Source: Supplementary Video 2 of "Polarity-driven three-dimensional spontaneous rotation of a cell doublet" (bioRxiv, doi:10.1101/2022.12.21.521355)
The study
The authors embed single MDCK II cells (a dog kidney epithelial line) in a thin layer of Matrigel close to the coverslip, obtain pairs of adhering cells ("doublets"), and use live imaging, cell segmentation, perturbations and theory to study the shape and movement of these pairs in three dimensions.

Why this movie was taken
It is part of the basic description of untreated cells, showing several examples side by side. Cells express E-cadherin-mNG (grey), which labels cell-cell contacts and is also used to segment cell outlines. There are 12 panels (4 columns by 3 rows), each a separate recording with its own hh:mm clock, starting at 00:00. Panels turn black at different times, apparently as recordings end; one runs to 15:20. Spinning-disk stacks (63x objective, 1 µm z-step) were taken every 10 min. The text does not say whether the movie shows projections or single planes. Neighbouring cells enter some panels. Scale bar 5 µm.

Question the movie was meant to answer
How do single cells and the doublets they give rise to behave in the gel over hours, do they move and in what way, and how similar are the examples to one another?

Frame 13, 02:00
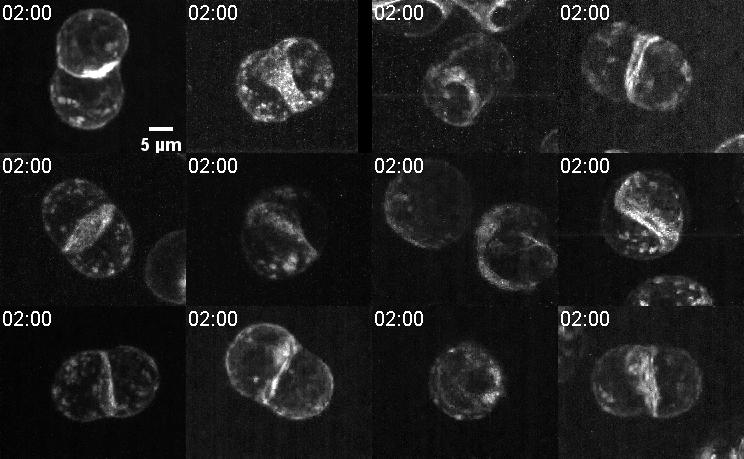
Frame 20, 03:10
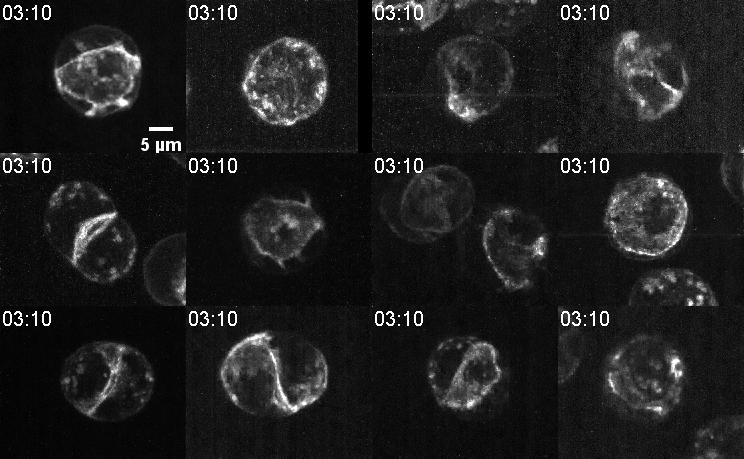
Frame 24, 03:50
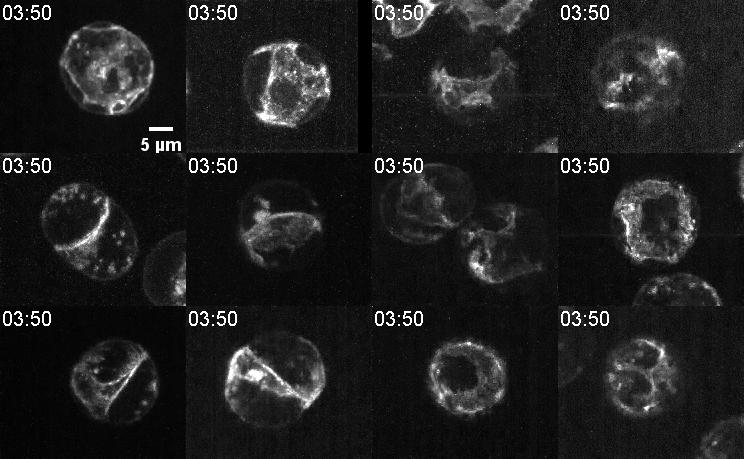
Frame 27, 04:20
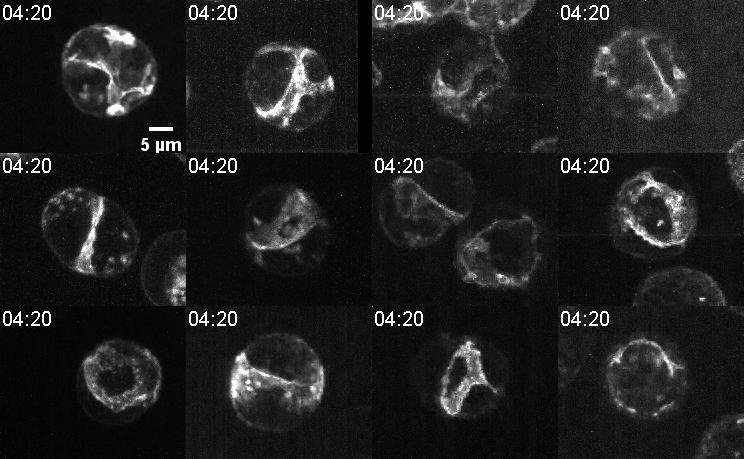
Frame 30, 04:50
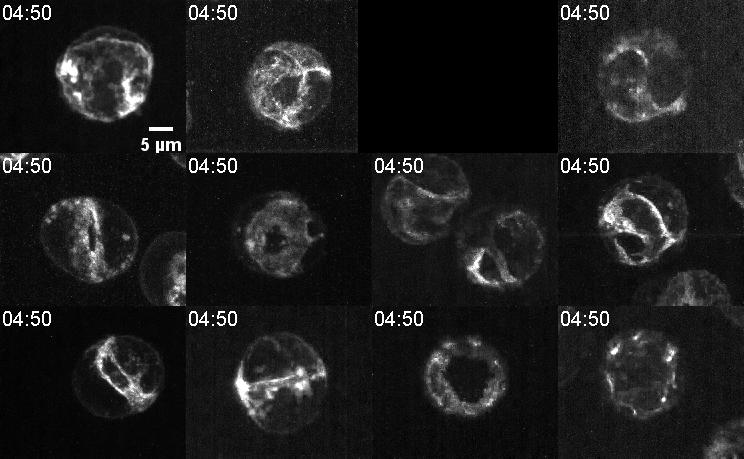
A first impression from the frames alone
The contact starts as a filled sheet, and the E-cadherin window opens later, perhaps alongside the onset of rotation. Seen: the right-hand middle-row contact is a filled disc at 02:10 and a ring by 03:00. The top-row second contact is filled and spotted at 03:00, has a faint dim centre by 03:30, and is a clear ring by 05:10. The left-hand middle-row contact is a filled oblique sheet from 01:40 to 02:30, shows a slit only at about 04:40, and is a ring from 05:10. That last pair is also the late starter: its contact is straight at 03:30, bows at 03:50, and tips at 04:50 to 05:10, while the outline becomes round. Inference: window opening, loss of contact symmetry, compaction and rotation may be steps of one polarisation event, so the late pair is late in all of them. Tilt could hide an earlier small window.

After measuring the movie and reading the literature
Cell contact opens a hole, not with rotation
The new contact between two kidney cells starts as a filled disc and later shows a hole, probably the forming lumen; of five pairs that could be timed, three turned before a hole could be detected, one at about the same time and one after.

The tests that would settle this, three-dimensional stacks from division with an apical marker and a delayed-patch perturbation, cannot be run on this movie. What follows is order, not cause.

After a single MDCK cell divides, its daughters build an E-cadherin-rich contact. The first reader saw this contact start as a filled sheet and later show a dark window, and proposed that opening, bending, rounding and rotation are steps of one polarisation event.

The first half holds in all three named pairs. The right-hand middle pair is filled face-on at 01:10 and 01:30, has a dark spot at 02:10 and a hole by 02:30. The second top pair goes from filled to ring between 03:00 and 05:10, the left-hand pair from sheet to slit to ring between 02:50 and 05:10. Two further pairs do the same. Exact times are uncertain: holes below about 7 µm² are lost in texture, speckle imitates them in the second top pair, and two pairs are oblique or edge-on beforehand.

The second half is not supported as a single event. Using loss of similarity between frames as a proxy for turning, rotation precedes a detectable window in three of five timed pairs, is about simultaneous in one, and follows it in one. Offsets run from about -50 to +170 minutes. Against my reading, four of five lie within about 70 minutes, and the window-first pair has a competing dark area and gradual motion, so a loose shared schedule remains possible. Rounding does accompany turning in several pairs, but tipping rounds a projection, and the paper plots elongation and deflection itself.

The window is probably the apical patch. In Supplementary Video 1 E-cadherin is low inside the podocalyxin spot in three of three pairs measured. One pair goes from overlap to a gap in two frames, but at frame 10 the patch leaves the image, so focus may contribute, and that pair swings during opening. There podocalyxin sits on a contact whose E-cadherin is still unbroken, so a filled contact may already be apically polarised. Video 2 has no such marker, so its windows are identified by inference.

The paper says most, not all, rotating pairs carry a lumen, and Ext. Fig. 1 shows a pair turning with a filled contact. Ext. Fig. 2 was not opened. The same group later timed lumen nucleation in MDCK pairs, podocalyxin arrival had been filmed, and cadherin clearance from new apical surfaces is in print.

The sequence is real and ordinary. What remains is the variable order of opening and rotation in five pairs.

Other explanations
1. One polarisation event drives window, bending, compaction and rotation. For: M1 is late in all; T2's window follows within an hour; rotation precedes or matches in 4 of 5. Against: M2 turns for one to three hours before a clear hole; B3 opens first. Likelihood of a strict event 0.1; of a loose shared schedule since division 0.35.
2. Tilt or resolution hides an earlier small window. Against: M4 and M2 nearly face-on with no clear hole. For: holes under about 7 µm² are undetectable, M1 is oblique and T2 edge-on beforehand. Likelihood that it removes the filled stage altogether 0.05; that it biases timing in one or more pairs 0.5.
3. E-cadherin ring by contact expansion without apical membrane. Against: podocalyxin in the gap, 3 of 3 Video 1 pairs. Likelihood 0.1.
4. Compaction coupled to rotation. For: roundness and proxy coincide in T2 (both 02:50), M4 (both 01:20), B1 (03:10, 03:20), M2 (02:10, 01:50); looser in T4 (03:30, 02:20) and M1 (06:00, 05:00). Tipping face-on rounds a projection by geometry; untestable here, and the paper plots elongation and rotation over time.

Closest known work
Nearest: PMC12238380 (opened by keyword), same group: MDCK pairs with E-cadherin and podocalyxin nucleate a lumen in the middle of the contact after division (example 1:40) or after meeting (2:00), timing quantified in Fig. 3c. Same: contact then central lumen within hours. Differs: no timing against rotation in passages read. What is left as new is only that order, in five pairs.
PMC4822036 (opened by keyword): podocalyxin filmed reaching the first MDCK contact at the two-cell stage; no rotation in passages read.
PMC9753465 (opened by keyword): states cadherin, PAR-3 and ZO-1 are cleared from the apical surface after apical proteins fuse; other systems.
PMC13553070 (opened by keyword): E-cadherin at the contact before apical components, MDCK, fixed cells.
PMC9545526 (abstract only): cadherin clears from the apical surface in fly gut.

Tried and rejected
First segmentation merged or lost pairs in M1, M4, T3 and T4; replaced by a check. The basin metric also marks cell interiors and speckle, so it counts only with persistence and sight. T3, T4, TL1, B4, B2 and the pair beside M2 were not timed (edge-on, folded or blurred); B1 comes into view already as a ring. Video 14 shows myosin only.
Withdrawn: the blebbistatin pair (Video 9) as evidence that the window persists without rotation. The window is visible at 01:15 and 01:45, but the view changes between those frames and I did not measure the arrest. Also withdrawn: that the Video 1 contact stays straight for two hours after opening.

